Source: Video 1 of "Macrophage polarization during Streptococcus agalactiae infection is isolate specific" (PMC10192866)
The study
The authors expose macrophages, made from the human monocytic leukaemia line THP-1 with 100 nM PMA, to 12 live GBS isolates of different serotypes and origins. They measure bacterial uptake, surface markers, cell death, metabolism and cell shape.

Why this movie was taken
It is the control of a set of four real-time movies; the other three show macrophages with GBS isolates added. Here no bacteria are added. Cells are in a heated dish (37°C) on a Nikon Eclipse TE2000-E confocal microscope. The frames are a single greyscale panel that looks like transmitted light; no fluorescent marker is mentioned for these movies. One image was taken every 30 s for 3 h (about 360 images). The paper states 600x magnification; there is no scale bar or printed clock in the frames shown.

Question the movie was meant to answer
What do macrophages without bacteria look like and do over 3 h (shape, movement, contacts, survival), as a baseline for the movies with bacteria?

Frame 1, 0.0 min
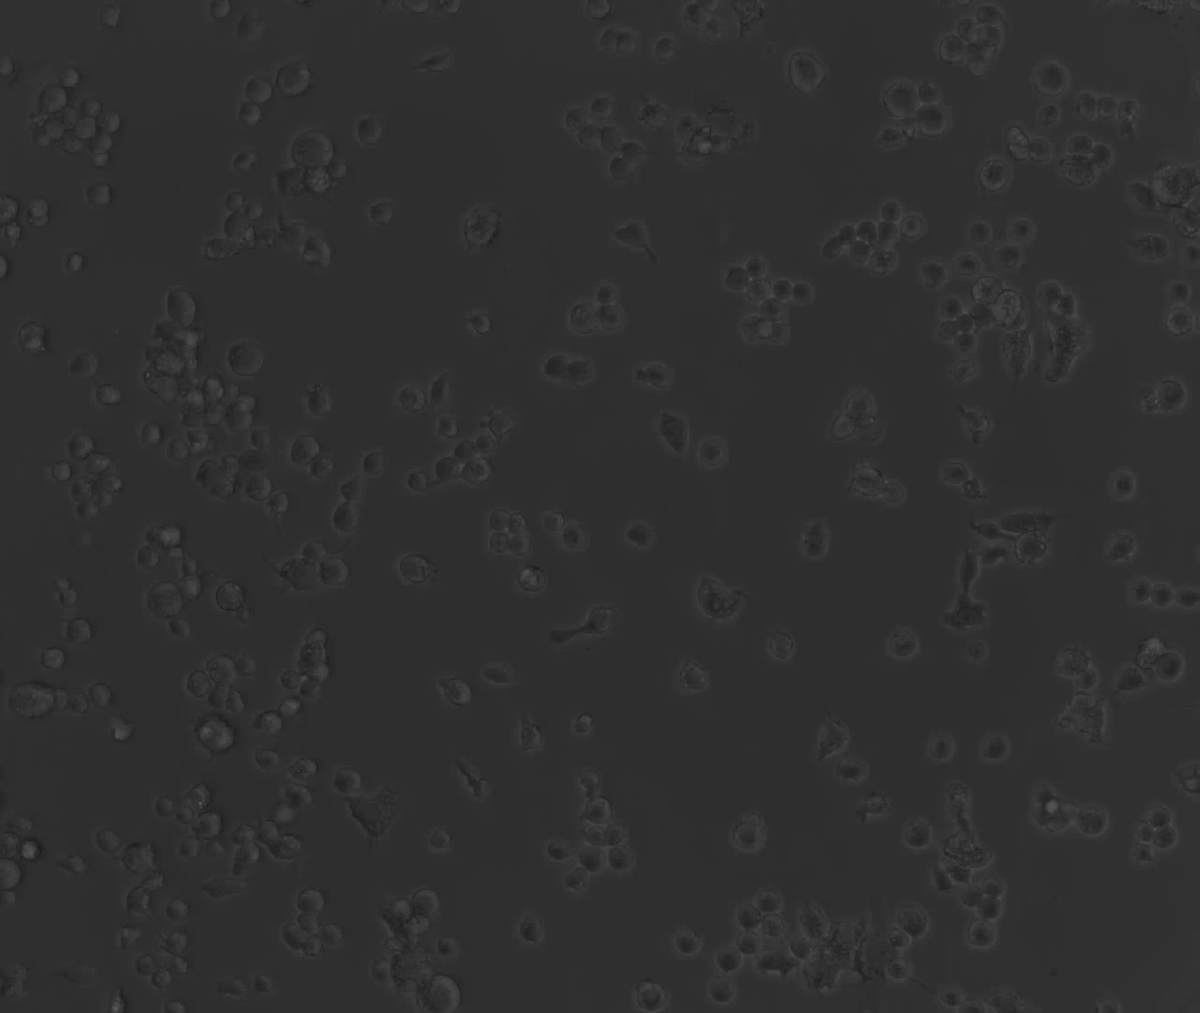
These are THP-1 monocytic leukaemia cells that PMA has pushed toward a macrophage state. PMA mimics diacylglycerol and activates protein kinase C; in other work on this line, that slows or stops division, raises integrin expression and turns floating monocytes into adherent, phagocytic cells. Once attached, such cells normally probe their surroundings with actin-driven ruffles and protrusions, using adhesion turnover and myosin contraction to move. With no GBS added, this movie asks how much of that shape change, movement, contact and death occurs without infection.

At the start the population is mixed. Most cells are still compact and round, many touching in small clusters or short chains, which suggests weak spreading and cell–cell adhesion, though uneven settling could also group them. A minority have spread or polarised: some are spindle-shaped, one draws out a thin tail, and several larger cells have irregular, ruffled-looking edges and granular interiors, probably vesicles and other organelles. This unevenness is common after PMA, because cells differentiate and attach to different degrees. The cells are sparse enough to leave open substrate for migration. Without a death marker, a round cell could be loosely attached, less differentiated or dying; one still image cannot separate these or show who is moving.

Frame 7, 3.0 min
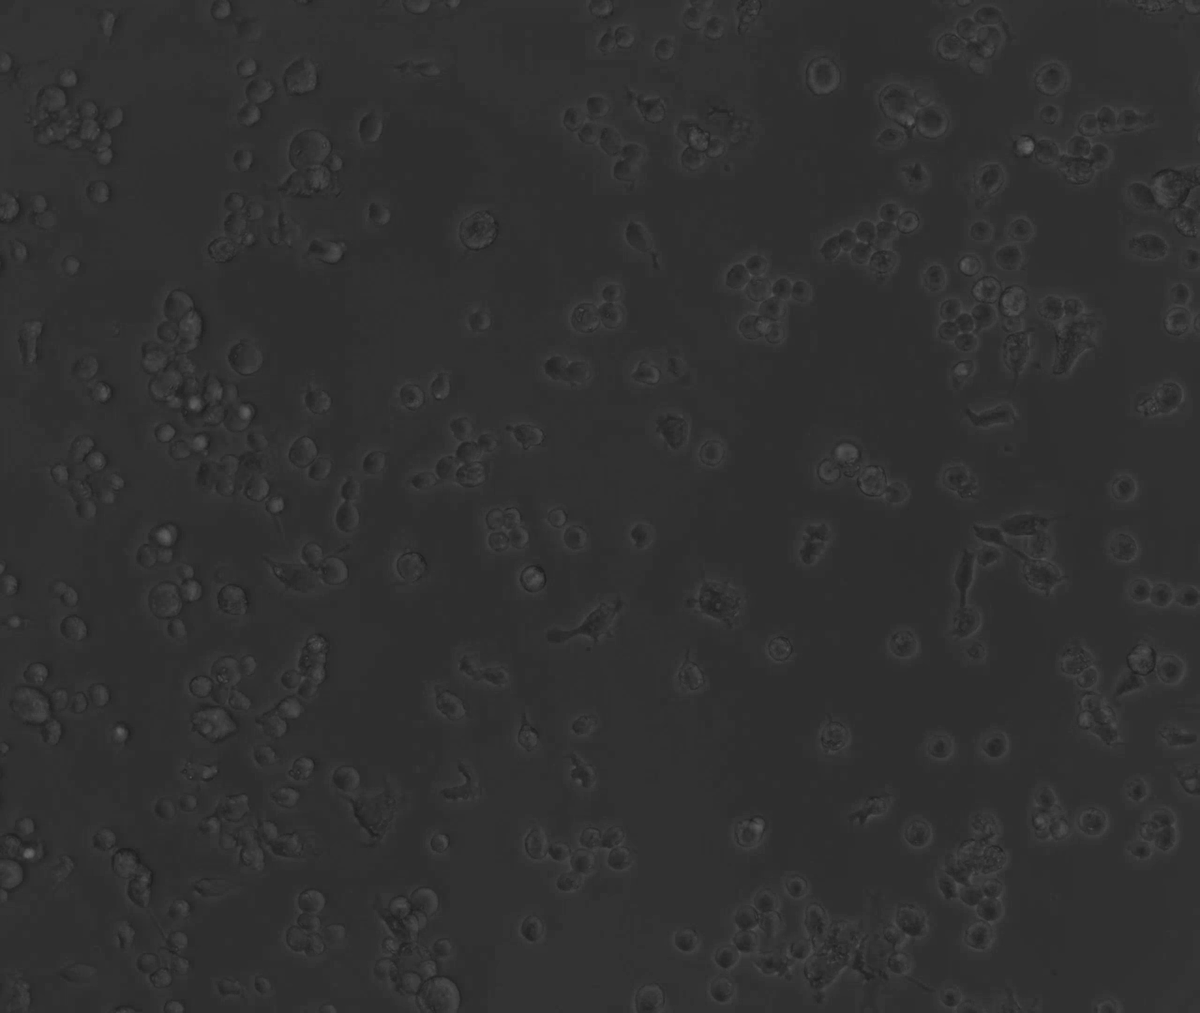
Without bacteria, the attached macrophages are already remodelling their edges and rearranging their contacts within minutes. One large spread cell changes from a lopsided outline to short projections around much of its rim, a smaller neighbour extends a thin upward process, and an elongated cell keeps its narrow tail while its opposite end reshapes. Local actin polymerisation, opposed by myosin contraction and adhesion release, probably drives this probing.

Contacts prove reversible: a cell stacked on a small cluster separates within the first 30 s, whereas a trio shifts toward a nearby pair and joins it by about 2 min. Elsewhere a small cell meets a ruffled neighbour and can no longer be resolved separately; overlap, engulfment or loss from focus are all possible.

Many round cells, including an isolated few and a row of three, barely move, so motility is as uneven as spreading. One irregular cell rounds up yet stays intact, so rounding alone does not indicate death. No clear lysis is visible.

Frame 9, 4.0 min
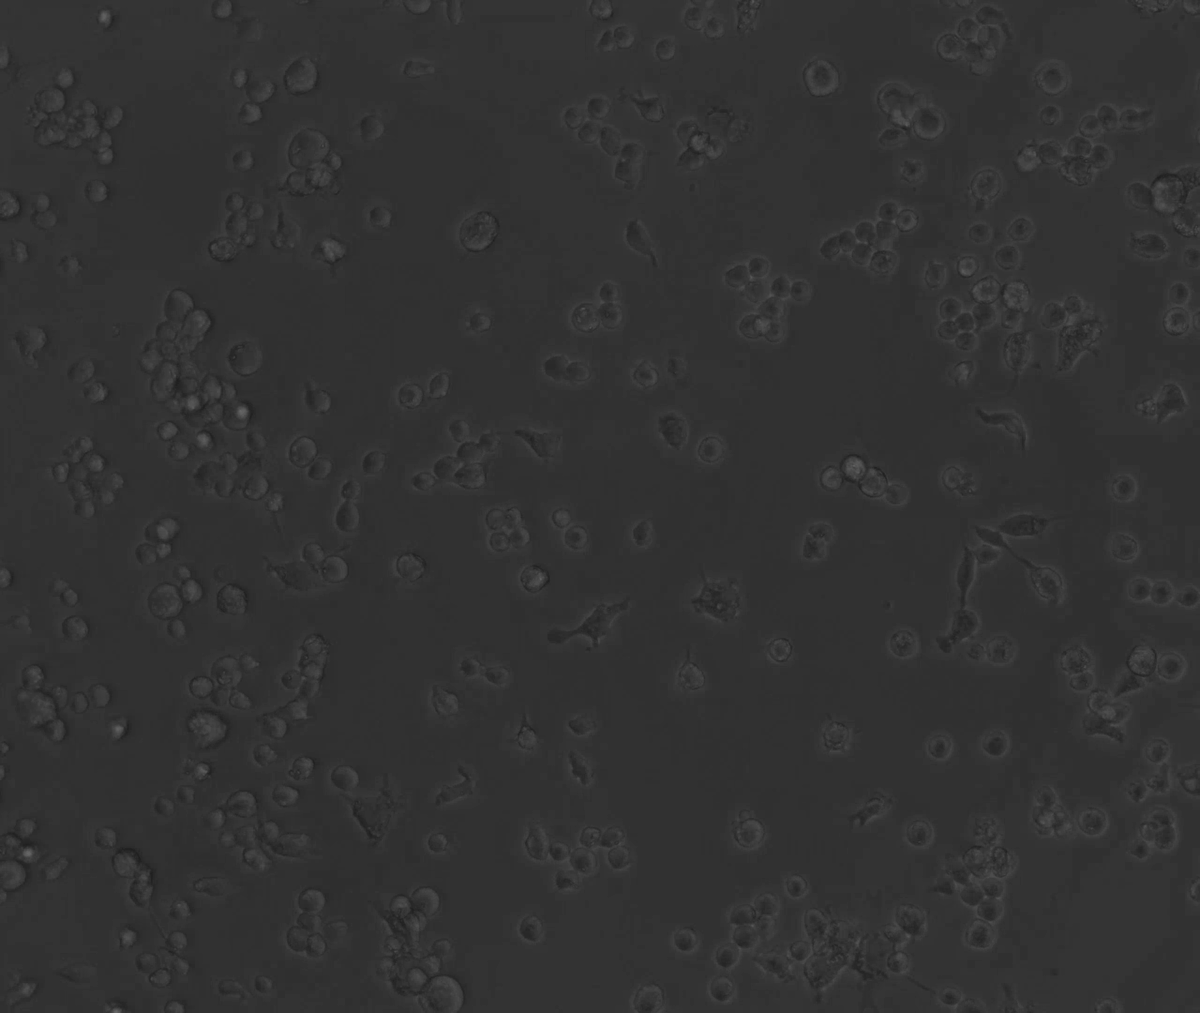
Spreading and retraction continue side by side in different macrophages, so each cell is probably running its own cycle of actin protrusion, adhesion and contraction. A cell beside a mid-field cluster broadens from a small body with a short process into a thin, flat triangle. At the lower end of the vertical spindle, a rounded cell pushes out a broad lobe by 3.5 min that is still there at 4.0. In the branched group, a ruffled cell smooths into an oval while it moves away from the others, and the thin link behind it lengthens although its far tip stays put. Crawling against a fixed adhesion would do this; the link may be the cell's own process or may join it to the dark spindle it is leaving.

One round cell only crosses this group: it had appeared at the upper edge by 2.5 min, overlaps the group at 3.0, stands free by 3.5 and lies beside a small round cell at 4.0. It covers several cell diameters in a minute, far faster than macrophages usually crawl, so a weakly attached cell drifting in the medium is likelier than directed migration. Many round cells again stay put, and no lysis is evident.

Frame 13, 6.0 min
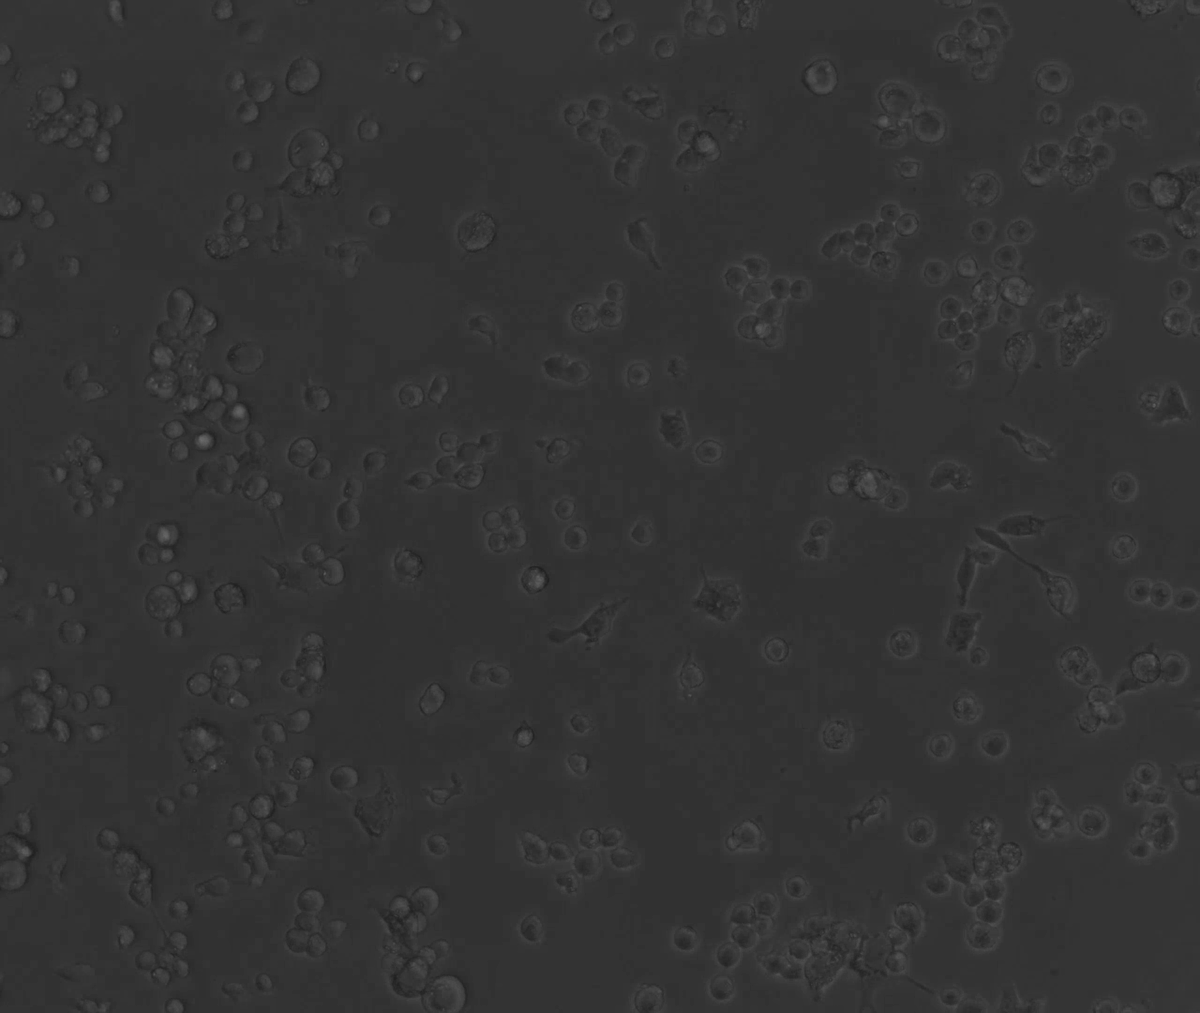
Individual macrophages cycle between spreading and retraction within about two minutes, so a single shape is a poor guide to a cell's state. The thin triangle beside the mid-field cluster has drawn back into a compact body with a short process, probably as contraction and adhesion release overtake actin protrusion. Meanwhile, a small granular cell above the branched group flattens progressively into a broad, ragged arc, and the lobed cell at the vertical spindle's lower end widens into an angular sheet.

A curved, elongated cell nearby straightens and shifts about half its length along its axis in small steps, a good candidate for true crawling. Within the branched group, the oval cell moves still farther from its anchored tip and the link between them keeps lengthening, so this pull is sustained. By contrast, the round cell that crossed the group shifts again by 4.5 min, then barely moves, which supports passive drift followed by renewed attachment.

In a group of four, the raised round cell loses its smooth outline by 4.5 min and comes to lie over its neighbour. Stacking, ruffling or blebbing could explain this, but no lysis is visible.

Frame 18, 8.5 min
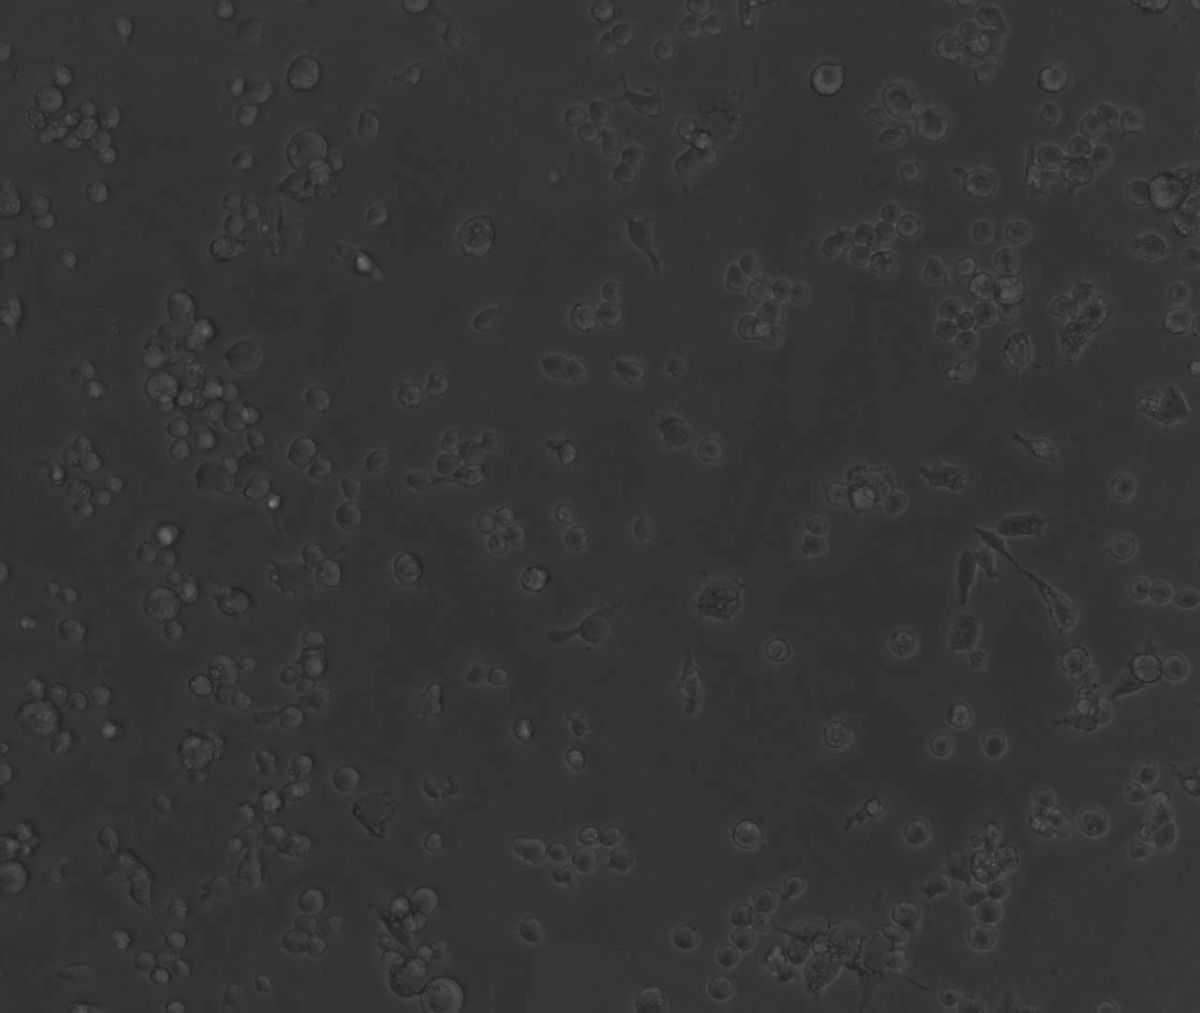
The uninfected macrophages keep trading spread for compact shapes, and old processes often survive while the cell body changes, as expected if long-lived adhesions hold a process while contraction acts elsewhere. The large spread cell in mid-field draws in its angular corners and becomes nearly round, with only a short fringe left. Its neighbour does the opposite: keeping its upward process, it goes from a kite to a spindle by pushing out a lower end, mostly between 7.0 and 7.5 min, probably by actin-driven protrusion. The tailed cell rounds its body yet keeps a process at each end.

In the branched group, the oval cell at the end of the long link narrows into a tapered body aligned with it, as if under tension, while the flattened cell above the group stays broad and ragged. A faint spread cell near the upper-left clusters gathers into a compact, thicker-looking body by 7.5 min, then shows pointed ends again by 8.5, so contraction need not be terminal. Many round cells hardly move, and no clear lysis appears.

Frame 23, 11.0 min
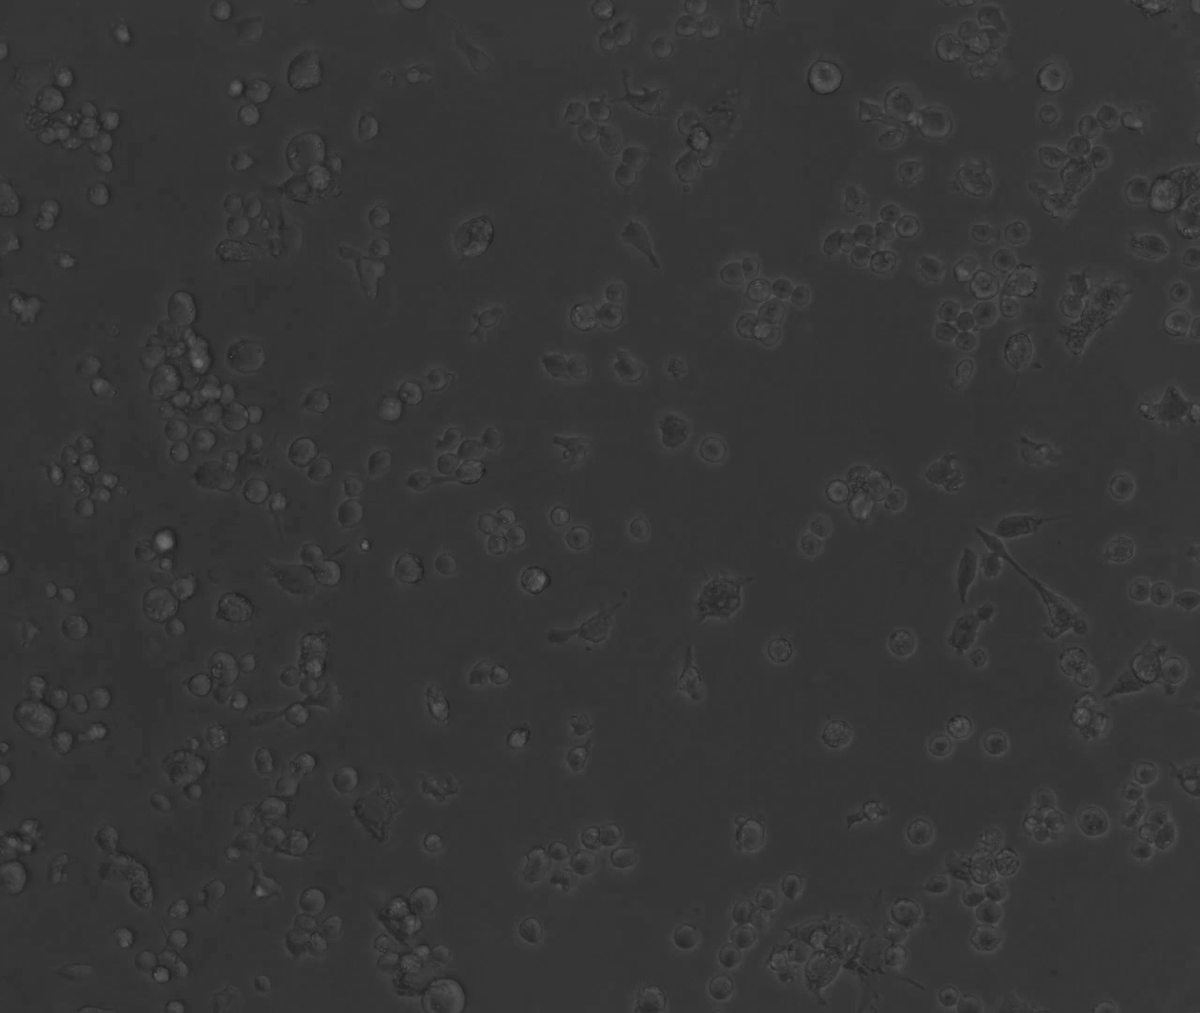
The uninfected macrophages are still switching between contraction and spreading, and several now reverse what they did in the last interval. The large mid-field cell that had rounded puts out pointed projections again, and its neighbour draws its new lower end back to a short kite, still holding its upward process. This supports cyclic, reversible actin protrusion and adhesion rather than a march toward rounding.

In the branched group, the tapered cell fans out into broad ruffles at its outer end by 10.0 min while the long link behind it holds. Its body now lies about twice as far from the fixed tip as at the start, so it has advanced by about two round-cell diameters while still tethered. A spindle above the group shows a fast cycle: its body gathers up by 10.0–10.5 min with the tail still attached, then flattens into a ragged shape by 11.0. The angular sheet below the vertical spindle narrows, while a large granular cell, or pair, near the upper-right clusters widens into open substrate. In that cluster a round cell abruptly loses its smooth outline between 10.0 and 10.5 min and has partly regained it by 11.0, so this is a brief burst of spreading or blebbing.

A few compact cells appear in previously empty spots, probably by drift. Many round cells stay put, and no clear lysis is seen.

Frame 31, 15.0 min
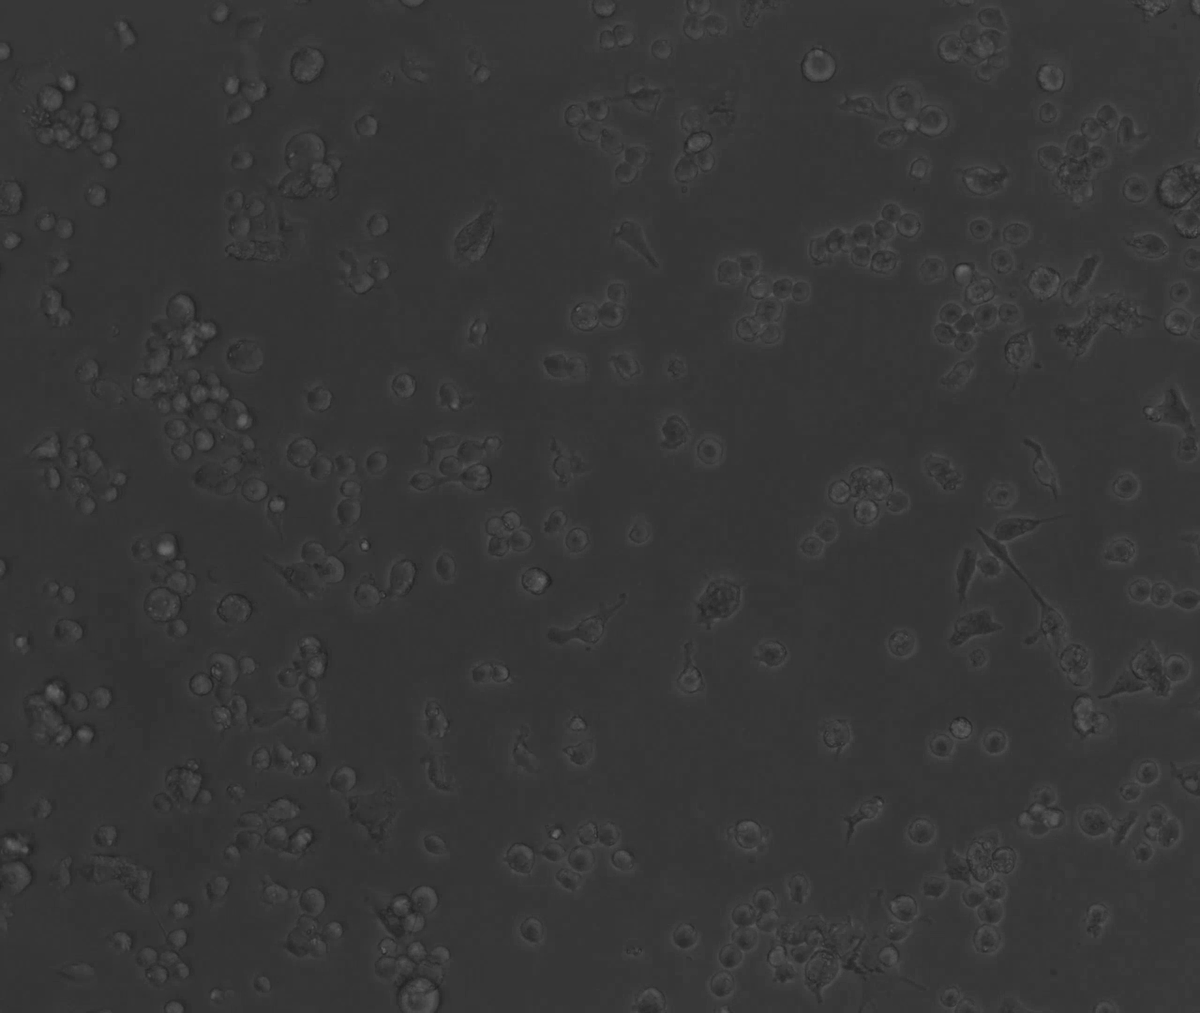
The uninfected macrophages now show more lengthwise polarisation, probably as actin drives protrusion at one end while adhesion or contraction confines the rest. The ragged cell above the branched group narrows into a spindle by 14.5 min, and an isolated granular oval cell gradually draws out a pointed end. Nearby cells do otherwise: the narrowed sheet below the vertical spindle spreads wide again, and the large mid-field cell withdraws most of its projections. Just below it, the tailed cell rounds into a lollipop but keeps its process, again suggesting that adhesions outlast body contraction.

Near the upper-right clusters, the uncertain granular "cell, or pair" separates into a rod-shaped cell and a flat ragged one, so more than one cell was likely present. To the left, a round cell arrives by 13.0 min beside a larger cell, which then elongates and touches it; a contact response or coincidence could explain this.

A large smooth cell in a left-edge cluster becomes lumpy, through either ruffling or blebbing. No clear lysis is visible.

